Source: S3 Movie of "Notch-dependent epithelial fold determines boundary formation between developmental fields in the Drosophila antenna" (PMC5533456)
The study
The authors ask how neighbouring fields of the fly antenna are kept apart, using the larval eye-antennal disc. They focus on the A1 fold, a ring-shaped epithelial fold between the proximal A1 segment and the more distal segments.

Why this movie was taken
It is the untreated control for a companion movie in which a laser inactivates Sqh-GFP in part of the fold (CALI). Here no CALI is applied. The disc is cultured ex vivo; the paired experiments used early third-instar discs, with clones induced by heat shock about 24 h earlier. Green is Sqh-GFP (non-muscle myosin regulatory light chain); magenta is RFP in random clones. White squares mark the centres of four tracked cells. The ending shows tracks alone, coloured by time from 0:00:00 (violet) to 10:10:00 (red, h:mm:ss), with a dashed line labelled A1 fold. The frame count suggests about 10 min per frame (not stated). No scale bar is visible in the frames supplied.

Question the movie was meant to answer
Without laser treatment, how do RFP-labelled cells move over several hours, and where do they lie relative to the A1 fold?

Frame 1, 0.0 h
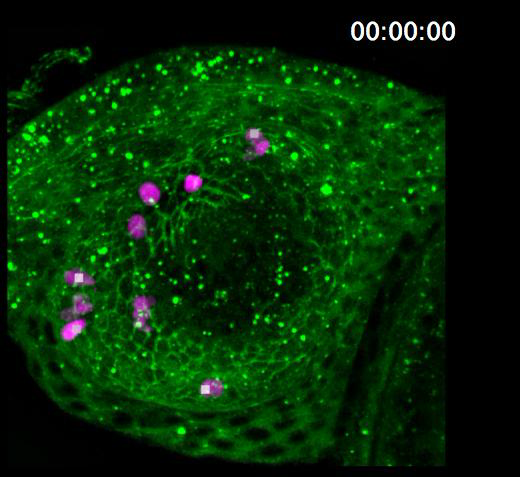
The antennal part of the eye-antennal disc is a folded epithelial sac whose concentric rings prefigure the antenna, with distal segments at the centre and A1 toward the outside. Non-muscle myosin II pulls on actin at the cell cortex; Sqh-GFP reports where its regulatory light chain is, not how much force it makes. The authors' idea is that actomyosin in the A1 fold helps keep proximal and distal cells apart, as myosin cables do at compartment boundaries in the fly embryo (PMC6302072). This unlasered disc shows how cells behave when that myosin is left intact.

At the start the tissue looks organised and intact. Sqh-GFP outlines a mesh of small, closely packed cells and runs in curved strands around a darker centre, which probably lies at a different depth. The view probably combines several depths, so cells at different heights can overlap. The fold itself is not marked here, so I can't assign each strand to it. The bright puncta may be myosin aggregates or vesicles.

RFP cells occur singly or in small groups, as expected for clones about a day old. Four are tracked, spaced around the edge of the ringed territory, and others lie nearer the centre. The rounder, isolated RFP bodies there are no larger than the tracked ones, so nothing marks them as flat peripodial cells; they probably belong to the same columnar epithelium.

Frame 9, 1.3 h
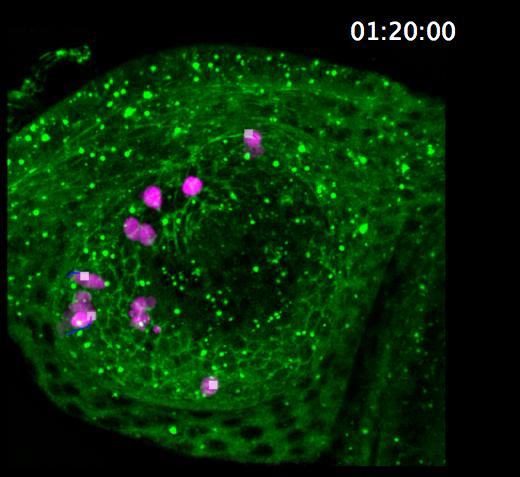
The epithelium stays broadly in place, with only local shifts among clone cells. The lower tracked cell in the lateral group moves toward its RFP neighbours and slightly inward, mostly after about 40 min, until their signals overlap. The RFP body moves about half its own length, and less than its marker suggests because the marker ends at the body's edge. The other three tracked cells show only small, partly reversing shifts. The moving cell's neighbours hardly follow it, so whole-disc drift is unlikely; a small rearrangement or a nucleus moving along a tilted cell is more plausible. Without the fold marked, I can't say this was a boundary approach.

One untracked RFP body elongates and becomes two-lobed by about 0.7 h, closes up around 1.2 h and is two-lobed again at 1.3 h. That reopening fits two overlapping cells, perhaps sisters of one clone, sliding past each other better than a single division, and no furrow or Sqh-GFP ring is resolved. The curved Sqh-GFP strands and cell outlines persist, so myosin organisation shows no gross loss in culture.

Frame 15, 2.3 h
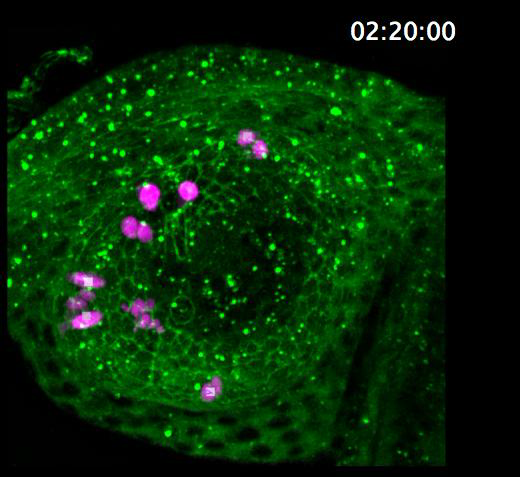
The four tracked cells hold their places: over this hour each marker wanders back and forth, with a net shift much smaller than a cell length. The lateral cell's earlier inward shift has stopped, so it looks more like local jostling than the start of migration. Strong junctions and neighbours probably keep these cells in place, but this control alone can't show that myosin in the fold is responsible.

RFP profiles change more than positions do. The upper tracked cell's dim companion brightens and separates from it, and the lower one gains a lobe. Since both companions appear gradually, nuclei moving along tall cells into the imaged plane are as likely as division. The earlier two-lobed body remains a stable pair, which fits two cells but not how they arose.

At 2.3 h a round Sqh-GFP ring, roughly twice its neighbours' width, appears beside the inner clone. It may be a cell rounding up for mitosis with cortical myosin; later frames must show a furrow.

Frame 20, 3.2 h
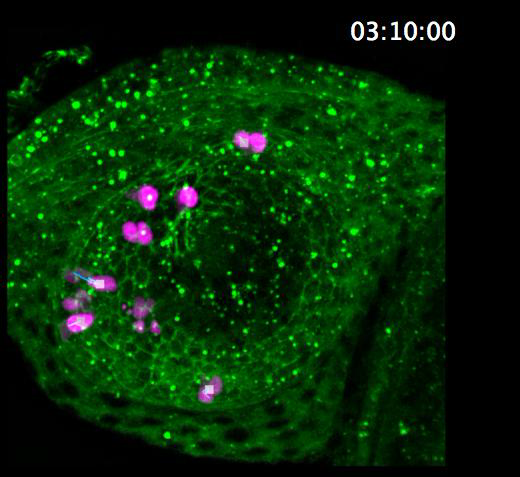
One lateral RFP cell now shifts inward while its neighbours do not, so movement remains local. From about 2.7 h, the upper tracked cell of the lateral group lengthens; its bright body then moves roughly half its length toward the centre, leaving a dimmer RFP patch at the outer side. A nucleus or cell body sliding along a slanted columnar cell could do this, with the patch as its trailing part, but two overlapping cells parting would look similar. The lower tracked cell in the group shifts slightly outward, arguing against whole-disc drift. The other two tracked cells stay near their starting places. Without the fold marked, I can't say whether the inward mover is nearing it.

The Sqh-GFP ring is gone by 2.5 h, with no furrow or daughter pair seen, so my mitosis suggestion remains unsupported, though ten-minute sampling could miss cytokinesis. The inner clone dims and separates into small round bodies, possibly dying-cell fragments or cells leaving the imaged plane.

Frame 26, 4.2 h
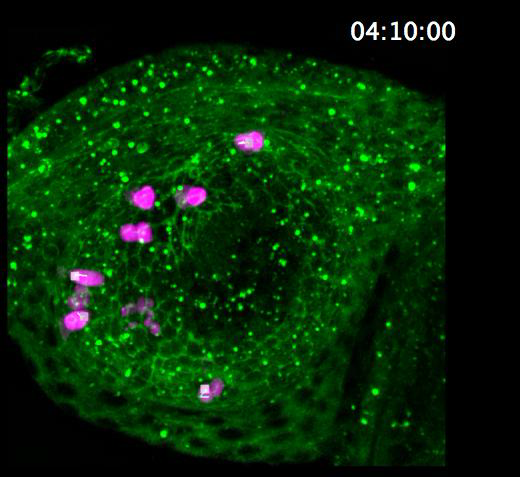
The lateral cell that moved inward now goes back: its RFP body returns toward the outer side by about half its length from 3.3 h onward, closing most of the gap to the dim patch behind it. This reversal weakens any reading of directed migration or of two daughters separating for good. A nucleus or cell body sliding back and forth along a slanted columnar cell fits better, as nuclei do in other pseudostratified epithelia. Its marker exaggerates the return, having jumped to the outer end of the body. The other three tracked cells stay within about a cell width of their places.

The untracked two-lobed pair merges into one rounded profile by 3.5 h, then separates again by 4.2 h. It is therefore not the fixed pair I described; two bodies probably pass over each other in depth.

The inner clone stays as dim, scattered round bodies, still compatible with cell death but without proof. Sqh-GFP outlines persist, so the epithelium remains coherent while cell contents shift locally.

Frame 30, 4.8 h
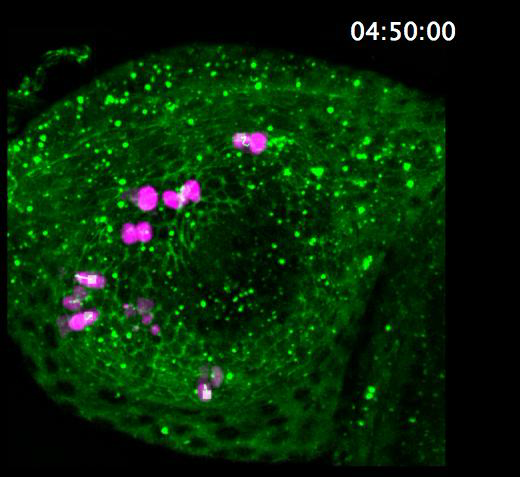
An untracked RFP cell near the dark centre looks as if it divides here, but a second labelled cell coming into view fits better. The bright body becomes compact and round by 4.5 h, lengthens by 4.7 h and is two-lobed at 4.8 h, with Sqh-GFP signal overlapping the waist. Rounding then splitting within about 20 min resembles mitosis, with myosin II narrowing a cleavage furrow. However, the total RFP here rises by about a third between 4.3 and 4.7 h, whereas a division only shares out the RFP already present. A dim RFP patch with Sqh-GFP signal already lay at the body's outer side, so a neighbouring cell or nucleus probably moves up and out from behind the first. The nearby pair merged and parted earlier in the same way.

The tracked cells still make only small shifts. The lower lateral cell lengthens toward the centre, while the upper one's body barely advances; its marker jumps from the outer end to mid-body and exaggerates the move. The lowest tracked cell stays put as its dim companion shifts inward, again pointing to local movement at different depths rather than migration.

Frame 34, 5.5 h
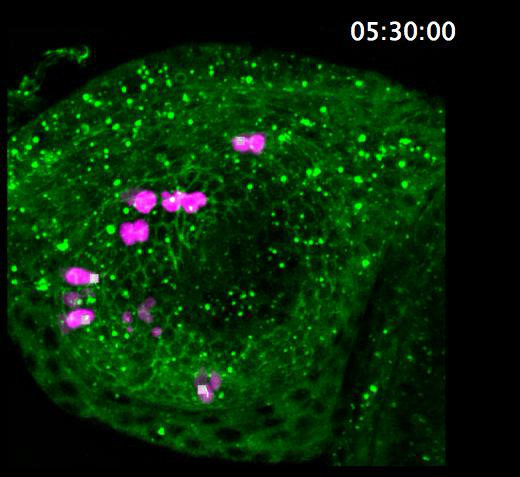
The pair near the dark centre stays as two bodies, but the details count against a division. The Sqh-GFP signal that overlapped the waist at 4.8 h does not stay between the bodies as a midbody would. By 5.3 h it lies over the outer one, while the bodies close up around 5.2 h and part again. The area they cover and their total RFP keep growing, to well over half as much again as just before they parted, more than sharing out one cell's RFP would give. At 5.5 h the inner body is itself lobed, so at least one further cell or nucleus may be overlapping in depth.

The upper lateral tracked cell slides outward again, gradually, by about a third of its length, adding to the back-and-forth that fits nuclear movement better than migration. Its marker stays inward and is left at the body's inner tip, so the track misses this retreat. The lower lateral cell barely moves, and the other two tracked cells remain near their places. With no lasting advance, neighbourhoods stay stable.

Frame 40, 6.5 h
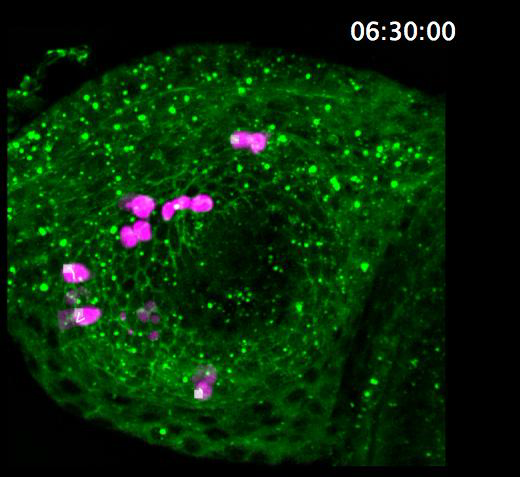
The RFP cells near the dark centre rearrange locally, while the wider epithelium holds its layout. The outer body of the pair opens by 5.7 h into a small lobed part and an elongated arm. From 6.0 h the group is a steady chain of three bodies, with Sqh-GFP bright over the middle one. Three bodies can't come from one simple division: cells or nuclei that overlapped in depth have probably slid apart, though a fragmenting or reshaping cell is also possible.

The upper lateral tracked cell rounds up and barely moves; its marker simply crosses from the inner tip to the outer end. The lower lateral body moves inward by about a quarter of its length, leaving a dim RFP patch behind, while its marker shifts outward. Between these two, an untracked RFP body that was brightest around 3.3 h has shrunk to faint pieces at about half that brightness. Its tracked neighbours stay bright, so bleaching is unlikely; it may be dying or sinking away from the imaged depth. The top and lowest tracked cells stay put, and the Sqh-GFP mesh and strands persist.

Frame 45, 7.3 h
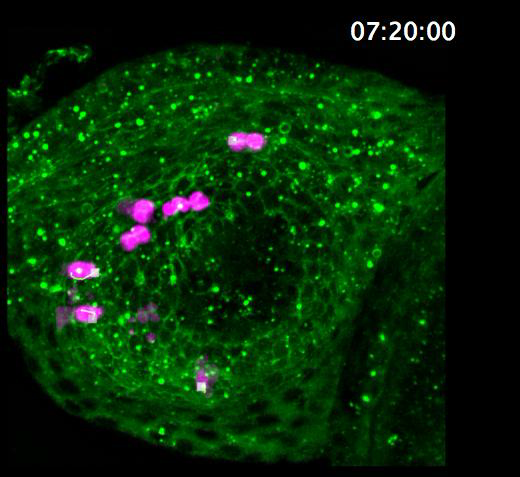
The disc stays in its steady state: cells keep their neighbourhoods while their RFP-filled bodies shift locally. The upper lateral tracked cell is round around 7.0 h, then lengthens modestly toward the centre by 7.3 h. Its marker crosses almost the whole body, from outer to inner end, so the track again overstates cell movement. The lower lateral body hardly advances although its marker shifts inward too. The top tracked cell keeps its place beside its partner.

The lowest tracked cell's RFP body narrows, dims slightly and draws inward by 7.3 h, leaving a thin RFP tail on its outer side, while its companion becomes faint and patchy. A nucleus or cell body sliding along a tall cell, with the tail as the emptied outer part, would look like this.

Near the dark centre, the chain's outer two bodies blend into one arm at 7.2 h and reappear by 7.3 h, favouring shifting overlap over new divisions. Polygonal Sqh-GFP outlines are clearer outside this chain at 7.3 h, probably because more of the cell cortex lies in plane; stronger contraction can't be inferred. Small Sqh-GFP rings come and go, with no visible furrow.

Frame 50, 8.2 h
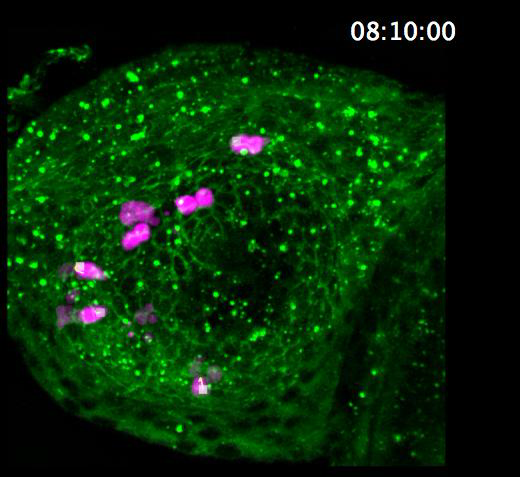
The epithelium keeps its neighbourhoods, but the Sqh-GFP pattern at the edge of the dark centre changes. Until about 7.5 h it is a row of strands pointing into the centre; from 7.7 to 8.2 h rounded and polygonal cell outlines take their place inward of the innermost RFP cells. The sheet there has probably tilted or risen so that its cells are seen more face-on; the mesh elsewhere hardly changes, so a general focus shift is unlikely.

The chain near the centre closes up around 7.7 h and then stays as two bodies, supporting changing overlap rather than added divisions. Just outward of it, an untracked RFP body dims and becomes broad and grainy after 7.8 h, with a faint tail and speck on its inner side. Its neighbour stays bright, so it may be sinking from view or beginning to break down.

The lowest tracked cell's body lies about half its length further inward at 7.5–7.8 h, with a thin RFP tail reaching back outward, then returns by 8.0 h as a compact, brighter body. Such a round trip fits a nucleus or cell body sliding within a tall cell that keeps its place. The upper lateral tracked body moves inward by about a third of its length, exposing a dim RFP patch behind it, yet its marker moves outward. The other two tracked cells largely hold position.

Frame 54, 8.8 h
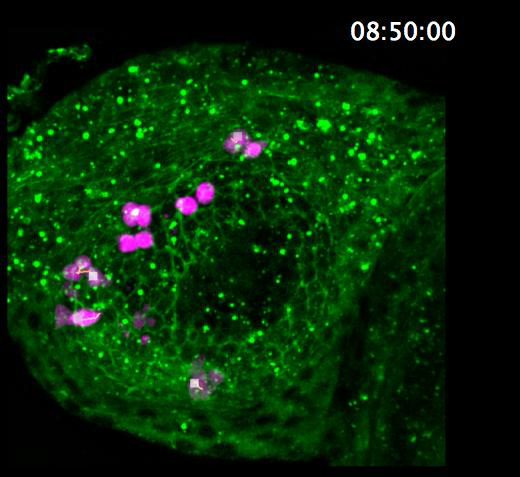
The epithelium keeps its layout, but the upper lateral tracked cell changes state. Its RFP body dims by 8.3 h, stretches into the patch behind it by 8.5 h, then becomes a cluster of rounded lobes by 8.7 h. Apoptotic fragmentation could do this, but so could several overlapping cells or nuclei shifting in depth. Its marker jumps inward although the cluster as a whole hardly advances, so this is not migration. The top and lowest tracked cells also dim, while the lower lateral body stays bright and slides slightly outward; a uniform focus change can't explain all four.

Nearer the centre, the grainy untracked body recovers as a bright, compact, two-lobed profile with a Sqh-GFP spot over it, which weakens my breakdown suggestion. The innermost pair parts by 8.5 h into two round bodies, through sliding or late separation of sisters. Sqh-GFP outlines still form a connected mesh around the dark centre, so junctions there probably remain intact.

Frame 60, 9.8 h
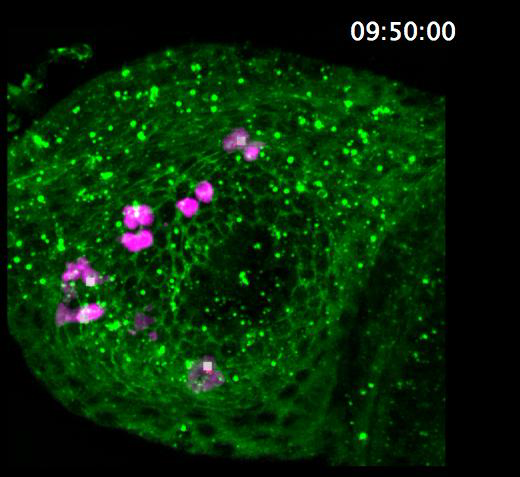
The epithelium ends this hour much as it began it, with RFP cells keeping their neighbourhoods. The upper lateral tracked cell's cluster neither disperses nor rejoins into a smooth body. Its lobes stay as an arch with a tapered inner tail. The smaller, faint and grainy pieces on the side facing the lower lateral cell sit among Sqh-GFP puncta, at the site of the untracked RFP body that faded there earlier, so not all of them need come from the tracked cell. Fragmentation after cell death remains possible, as do several overlapping cells; the group's total RFP does not fall, so the signal has spread out rather than been lost. The lower lateral body barely moves, and its dim outer patch persists, perhaps as a separate cell or the trailing part of the same one.

In the lowest tracked group, separate lobes gradually gather into one broad, dim, grainy profile by 9.8 h. Its marker jumps inward by 9.0 h and stays there, although the group as a whole advances much less, so this is not clear migration.

The innermost pair stays apart throughout, which supports two distinct cells but not a recent division. Sqh-GFP outlines look clearer beside the dark centre, probably because more junctions lie in plane; myosin there remains organised, but the unmarked fold still prevents a boundary reading.

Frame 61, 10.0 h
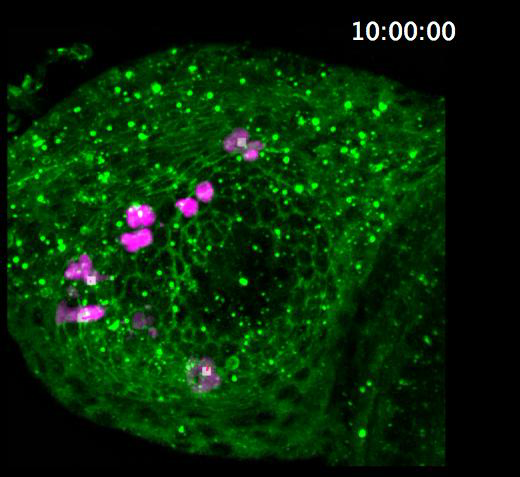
The epithelium holds its arrangement over these ten minutes, with all four tracked cells staying within a fraction of a cell length of their places. The changes are in the shape of RFP bodies. The upper lateral cluster draws together, its arch partly closing, while the faint grainy pieces beside it shrink to one dim patch. Loss of debris from a dying cell could do this, but so could lobes shifting in depth, and RFP in the main lobes remains bright.

A small Sqh-GFP ring, about one cell wide, appears beside the lowest tracked group. It could be a rounded cell with cortical myosin or a large vesicle; earlier rings vanished without a visible furrow, so I wouldn't call it mitosis.

Sqh-GFP still outlines polygonal cells inward of the innermost RFP pair and forms elongated strands outward of it. That contrast probably reflects cell shape or tissue tilt, and doesn't by itself locate the A1 fold.

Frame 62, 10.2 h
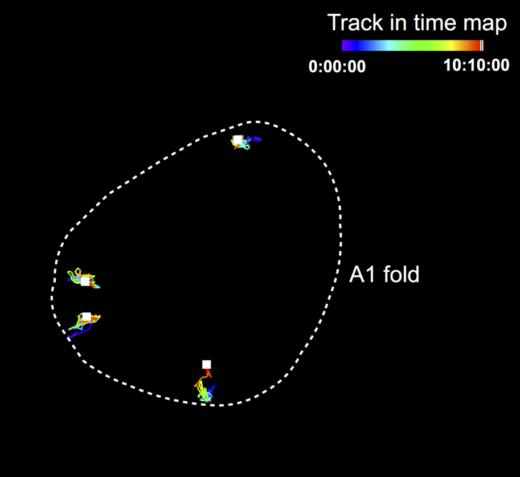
With the A1 fold now drawn, all four tracked cells lie just inside it, on the distal side, and none of their tracks crosses it in about ten hours. The lower lateral cell comes closest: its track starts beside the outline, where its RFP body touched the line in the first half hour, moves inward by about 1.3 h, comes nearly back at about 3 h and then withdraws. The lowest track comes up close to the fold several times up to mid-movie, then ends further inside. The upper lateral track loops back and forth, and the top one drifts a short way along the fold. Each cell's marker finishes within about one RFP-body length of where it began.

Cells beside an intact fold therefore jostle locally and stay on their side. That fits a boundary, perhaps held by actomyosin tension, but ordinary junctional adhesion could also hold them. Marker jumps exaggerate several excursions, including the lowest cell's late retreat, and the single fixed outline ignores fold movement. This disc alone can't test whether myosin is needed; that takes the CALI companion.

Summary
The antennal disc is a folded epithelium in which junctions hold cells among their neighbours while cortical myosin II can tense and shape them. Sqh-GFP shows where that myosin is, not its force. Over about ten hours without laser treatment, the epithelium keeps its layout, and Sqh-GFP outlines persist.

RFP-filled bodies shift locally. The lower lateral tracked cell moves inward by 1.3 h. The upper lateral one advances by 3.2 h, retreats by 4.2 h, and continues back and forth until its RFP breaks into lobes at 8.3–8.7 h. The lowest tracked body slides inward at 7.3–7.8 h, returns by 8.0–8.2 h, and is grainy by 9.8 h. The top one shifts slightly along the fold.

Near the dark centre, RFP bodies part, merge and part again between 4.5 and 8.5 h. Their total RFP rises too fast there for a simple division, so a second labelled cell probably came into view. Much of the motion probably comes from nuclei or cell bodies sliding within slanted, tall cells, though this movie can't separate that from overlap in depth. From about 7.7 h, polygonal Sqh-GFP outlines replace strands at one edge of the dark centre, probably as the sheet there tilts.

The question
The movie answers this partly. The four tracked RFP cells make short, mostly reversing movements, end within about one body length of their starts, and stay on the distal side of the A1 fold; none crosses it. The 10.2 h tracks show this most directly, with the lower lateral cell touching the outline at the start and the lowest track coming close up to mid-movie. Frames from 0.0 to 10.0 h confirm that the bodies stay near their starting places, although marker jumps exaggerate some excursions.

Four cells are few, the single outline ignores fold movement, and no tracked cell tests crossing from A1 inward. In the CALI companion, tracks beside the lasered region step outside the outline and are labelled as crossing, while the others are labelled as not crossing. That contrast supports a role for myosin, but one disc of each kind can't establish it without the study's quantification.

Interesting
1. The upper lateral RFP body slides inward and back several times (3.2, 4.2, 5.5 and 8.2 h), and the lowest body makes a round trip at 7.3–8.2 h, trailing a thin tail. This could be nuclear movement in a pseudostratified epithelium; in wing discs, nuclei wander with little persistence until shortly before mitosis (PMC7342018). Confidence is moderate that the motion is real, low for its cause. Full z-stacks with nuclear, membrane and cell-cycle markers would test it.

2. Some RFP groups become scattered round bodies: the inner clone by 3.2 h, which loses over half its RFP by 10 h; an untracked body between the lateral tracked cells, fading after 3.3 h; and the upper lateral cell by 8.7 h. Local cell death, from clone induction, culture or light, could cause this; cultured eye-antennal discs show more caspase-positive cells by 12 h (PMC5042436). Overlapping cells could look similar. Confidence is low to moderate. A live caspase reporter, compared with freshly fixed discs, would help.

3. Untracked RFP bodies inside the upper lateral side of the fold shift away from it by roughly one body width between 0.0 and 8.8 h, while the two lateral tracked bodies drift about a third of a body length the opposite way along the fold, so the two sets draw closer. With the late change in Sqh-GFP pattern beside the dark centre, this might mean the fold is deepening or the sheet is tilting. Confidence is low. Depth-resolved tracking with a membrane marker would distinguish these.

